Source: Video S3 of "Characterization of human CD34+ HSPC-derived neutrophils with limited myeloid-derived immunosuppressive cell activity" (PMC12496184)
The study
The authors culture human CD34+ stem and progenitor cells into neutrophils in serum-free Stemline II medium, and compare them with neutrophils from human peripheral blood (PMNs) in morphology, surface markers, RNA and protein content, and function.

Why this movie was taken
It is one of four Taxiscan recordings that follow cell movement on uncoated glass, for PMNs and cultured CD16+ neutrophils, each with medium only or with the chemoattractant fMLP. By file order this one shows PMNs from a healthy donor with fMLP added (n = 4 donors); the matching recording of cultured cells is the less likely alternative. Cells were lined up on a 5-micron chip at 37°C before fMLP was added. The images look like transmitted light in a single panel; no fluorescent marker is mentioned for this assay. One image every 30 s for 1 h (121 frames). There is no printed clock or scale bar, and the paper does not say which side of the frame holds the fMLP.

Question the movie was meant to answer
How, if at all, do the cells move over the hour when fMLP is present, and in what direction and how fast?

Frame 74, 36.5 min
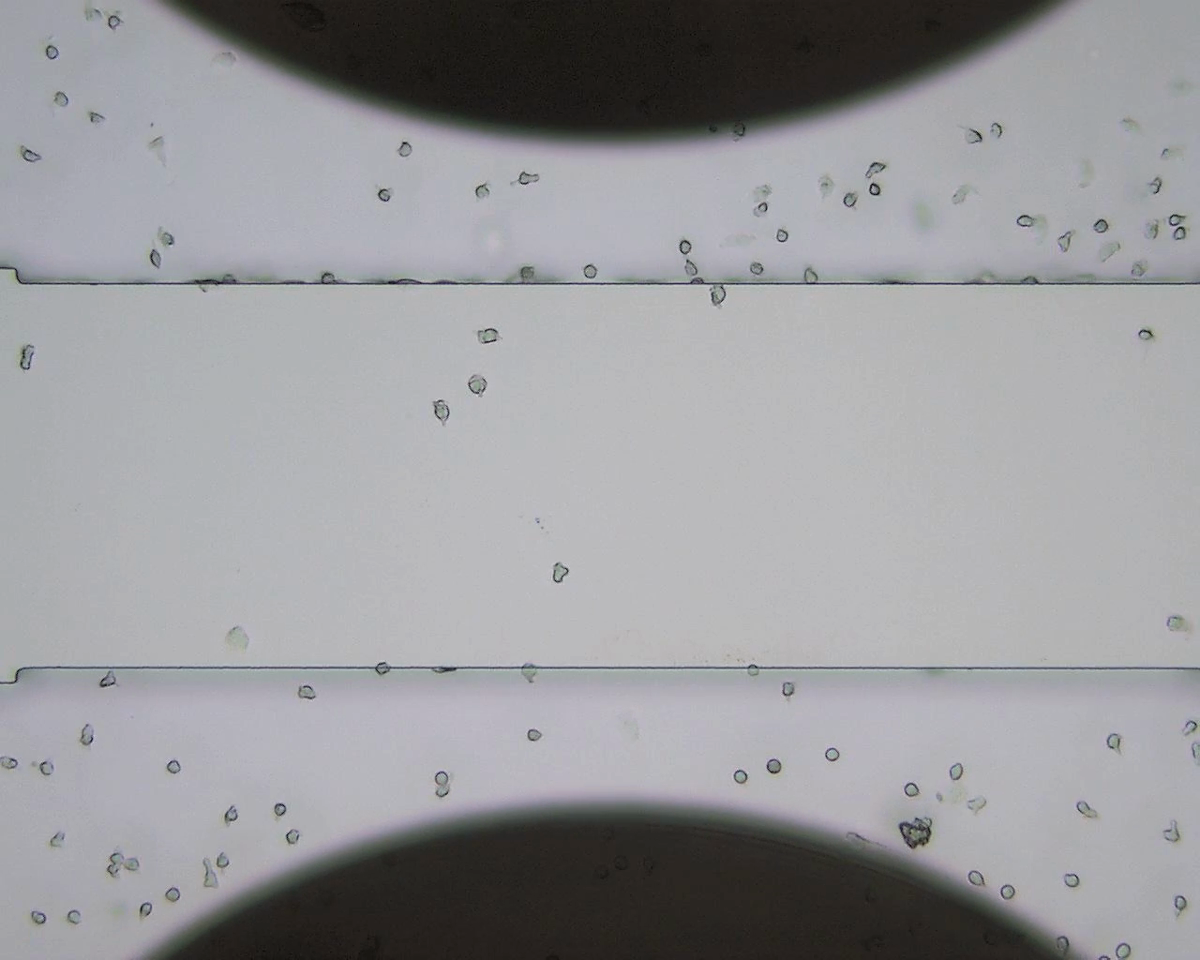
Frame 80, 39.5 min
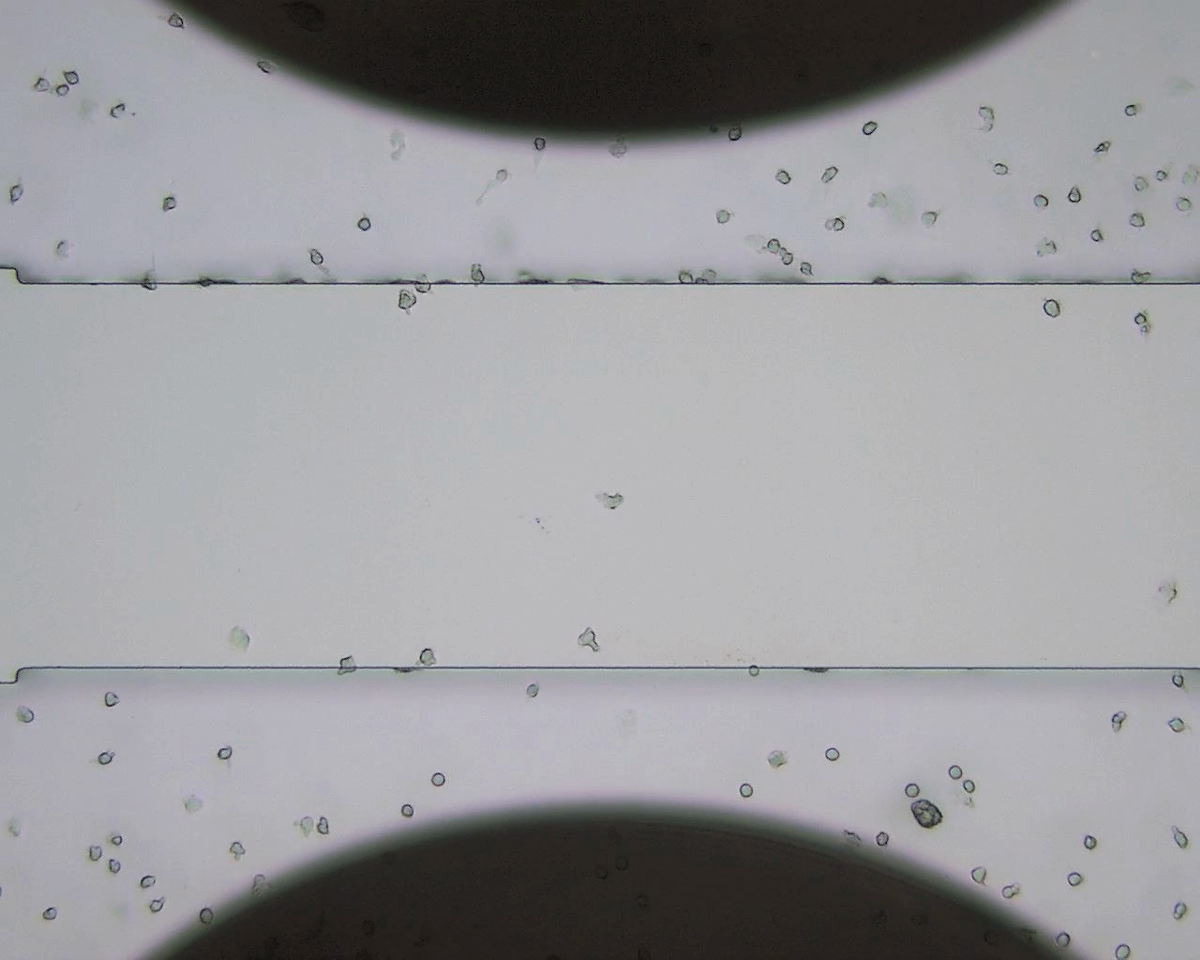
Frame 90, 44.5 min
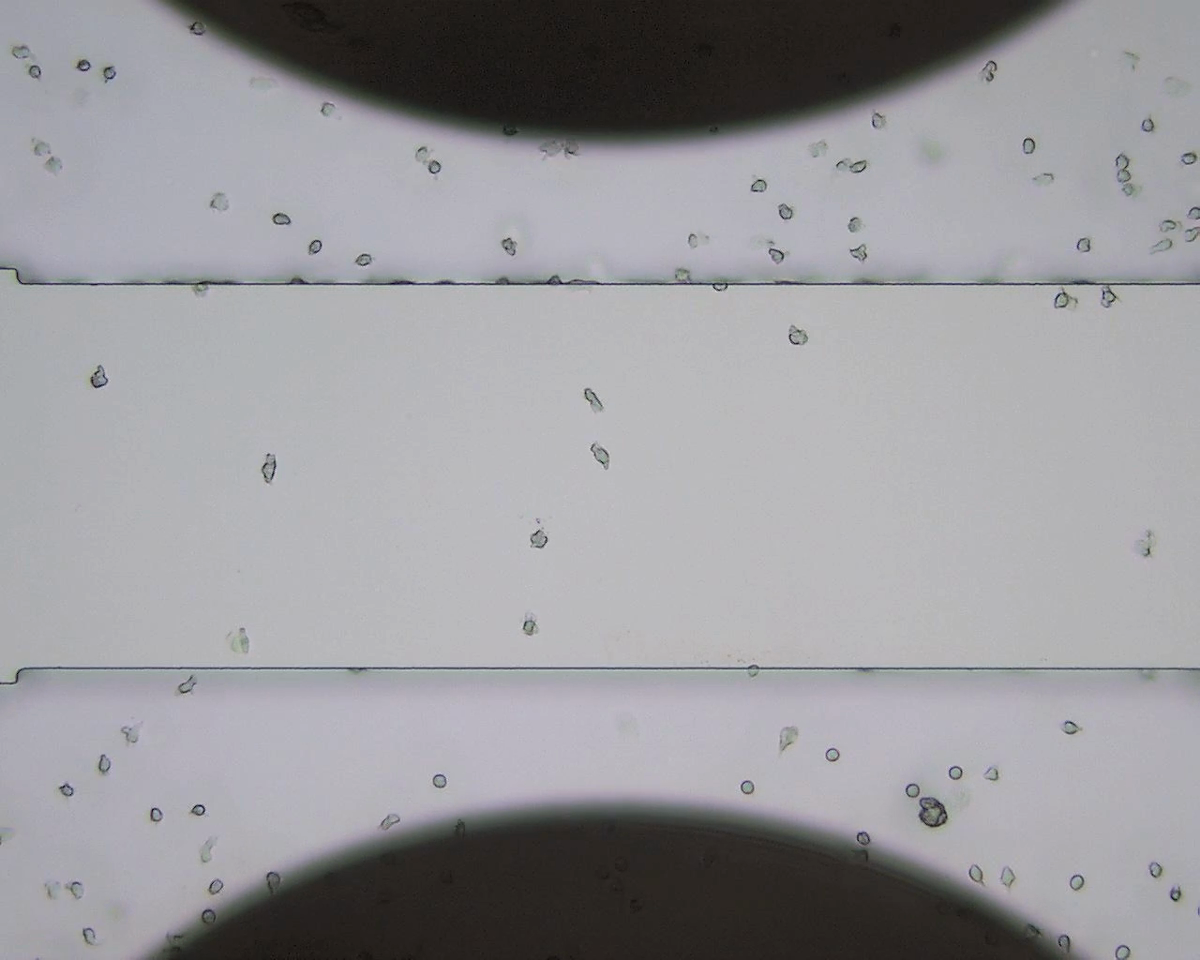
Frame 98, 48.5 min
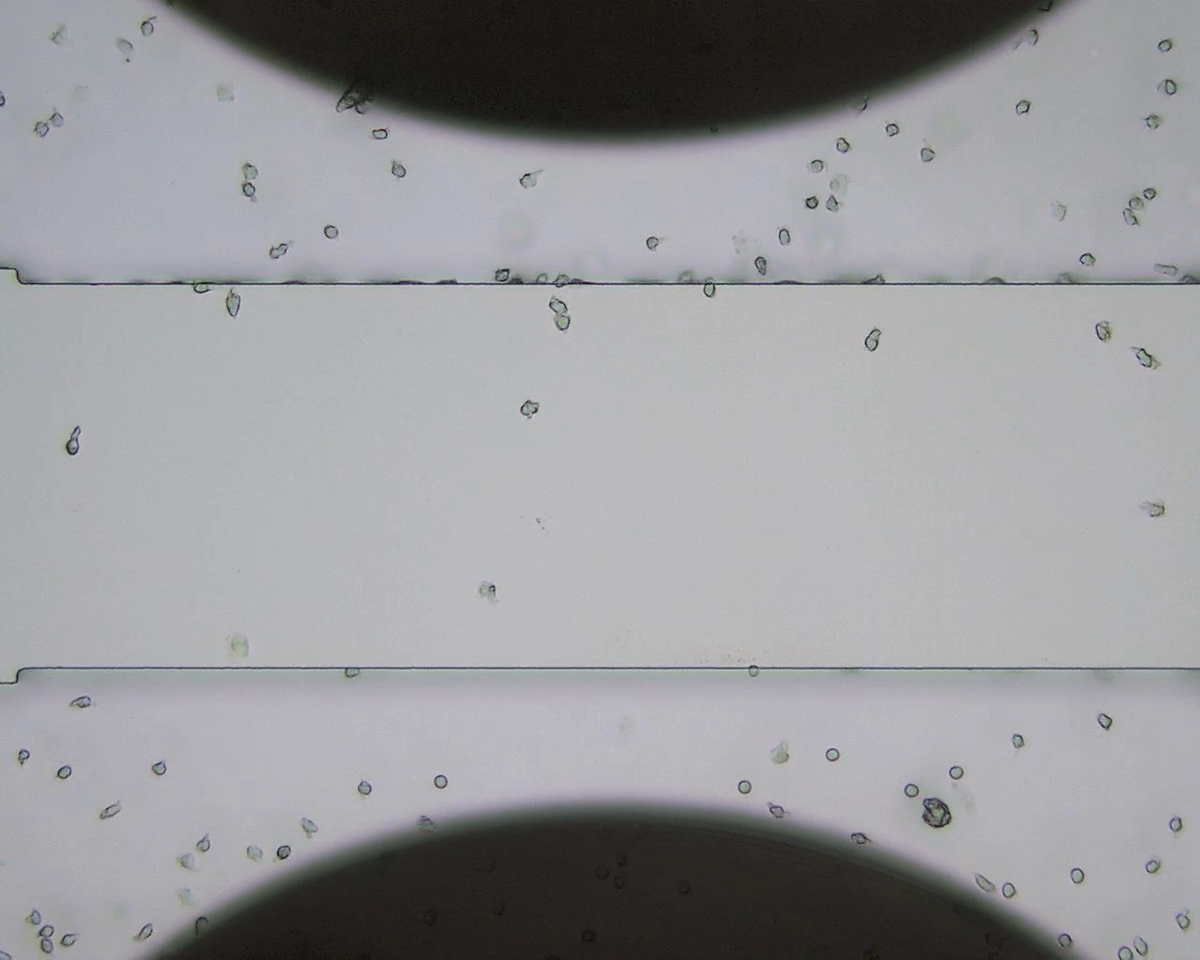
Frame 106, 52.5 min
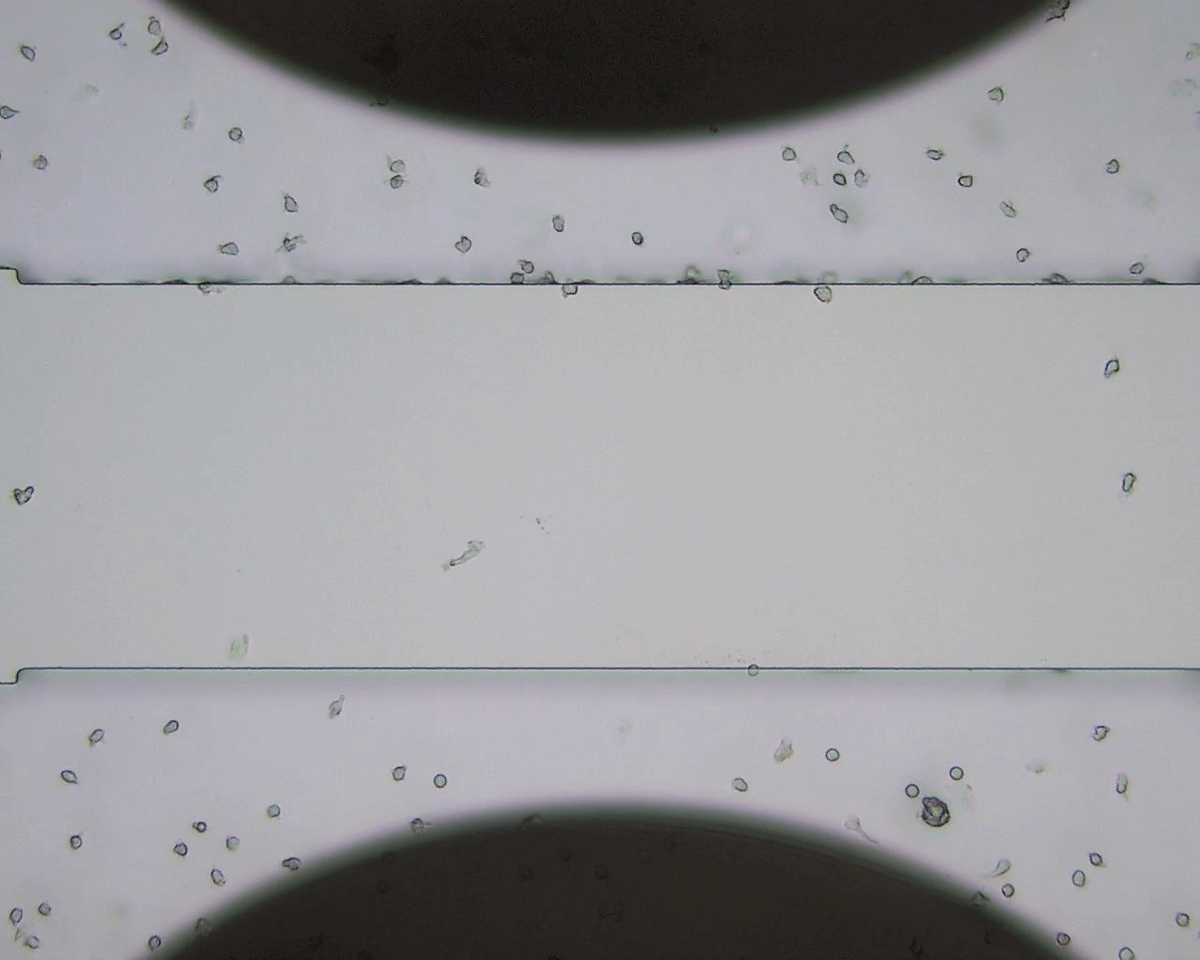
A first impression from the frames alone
A neutrophil that has crossed crawls back with stable reversed polarity for over 10 min. Seen: one cell re-enters from the far compartment at about 40.5 min. It travels obliquely inward to more than half the terrace depth without turning, with its rounded body leading and its tail behind. Known: reverse migration occurs in neutrophils in other settings, but a persistent return over an fMLP terrace is not expected if the gradient still points outward. Inference: possible causes are a decayed or inverted local gradient, FPR1 desensitisation with attraction to signals from the loading side, or a self-maintained polarity that ignores the cue.

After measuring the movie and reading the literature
One white blood cell walks back, straight
In one recording, one neutrophil came back from the attractant side across more than half of a narrow ledge in an almost straight line for 11.5 minutes while 7 of 9 tracked neighbours still moved outward; why it did so cannot be told from this film.

What could not be tested comes first: there is no gradient tracer, receptor measurement or second donor, so the cause is open.

The event is real, once. In the PMN + fMLP recording one cell sits in the far compartment just above the terrace edge from about frame 64, facing inward with a thin tail, slips over the edge at frames 79-83 and crawls obliquely inward. Over frames 86-109 it covers a net 139 um along 148 um (straightness 0.93) at 12.9 um/min, 23 of 23 steps inward, to 0.58 of the terrace depth, then leaves sideways (scale assumes a 260-um terrace). Body leads, tail trails. Drift is a few pixels.

It is not the only returner: at least two more cells re-enter, at frames 105-106 and 119-121, and an outbound cell turns back at frame 99. None of the three other Taxiscan movies shows a re-entry from the far compartment or an equal run, including the other fMLP movie.

Is it just persistence? Medium PMNs make eight inward excursions of at least 40 um, the best straight one 89 um. But 0 of 59 moving 11.5-min windows there, from only five tracks, went inward at a comparable rate. A random-walk model gives 0.6-17% for such a deep straight run as persistence goes from 3 to 10 min. The control neither explains the run nor makes it extraordinary.

Was the outward cue still there? Seven of nine neighbours moved outward during the run; two near the far edge did not. Directionality then vanished after about 52 min, and had weakened in the far compartment after 30 min. Yet medium-only PMNs show outward indices of 0.35-0.53 after 20 min, so the index reflects where cells enter as well as any gradient. It proves neither a live nor a spent cue.

My leading account, about even odds, is a cell that lost direction on the attractant side and kept its polarity, with receptor desensitisation the closest rival. Active attraction back is possible but unsupported: far-compartment cells do not drift that way.

The paper says only that cells showed directionality; Figure 3 and the supplement's text contain no Taxiscan plot. Reverse migration of human neutrophils in confined devices, some with fMLP, is known. What is left is one instance in an open slit. Tracking all returners in four donors, with a tracer and fresh fMLP at 40 min, would decide it.

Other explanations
(1) FPR1 desensitisation or saturation in cells that have sat at the fMLP side, about 25%: fits the 2 of 9 non-outward cells being near the far edge; receptor state is unmeasured, and it overlaps the best explanation. (2) Active attraction to the loading side, or repulsion, about 12%: the straight path and the late negative index (-0.16, -0.21; 5 cells) allow it; far-compartment cells show no net drift toward the terrace (index 0.05-0.13 outward). (3) Self-maintained polarity against a live outward cue, about 10%: see novel case. (4) Terrace-wide inverted gradient or bulk flow, about 2%: 7 of 9 neighbours move the other way and the cell is polarised and crawling. (5) Tracking error, drift, splice or another leukocyte type, about 1%; cell type is not testable.

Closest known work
Nearest opened: PMC8653704 (passages), a review of human neutrophils in microfluidic devices. It describes Hamza 2014 (retrotaxis in confined channels; lipoxin A4, fMLP, zymosan), Wang 2018 (tapered channels with fMLP, LTB4, IL-8; four patterns including reverse migration) and Tharp (persistent movement away from IL-8). Same: human neutrophils, in vitro, confinement, reversal after outward migration, including fMLP devices. Left as new: only that one such return is seen in an open 5-um slit between chip and glass. The originals PMC6258301 and PMC3928968 could not be opened. PMC3413999 (passages): zebrafish neutrophils leave a wound by zero-drift diffusion; in vivo. PMC5789854 (passages): fMLF gives mainly convergent movement, C5a and IL-8 divergent. Abstract only: PMC8595366, the rear of strongly polarised HL60 cells resists new input; PMC3897492, oscillation under opposing gradients.

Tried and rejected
Drift, splices and flow. Random walk as full explanation: depends on the persistence time, and 0 medium runs match. Population-level return: no net drift toward the terrace in the far compartment. Directional index as proof of a gradient: rejected, because medium-only PMNs also score 0.35-0.53 after 20 min. The tracker drops merged cells and cells within about 9 px of the top edge, so re-entries were checked by eye but not counted systematically; the dense wave at 0-15 min is undercounted. It does find plainly visible outward crossers.

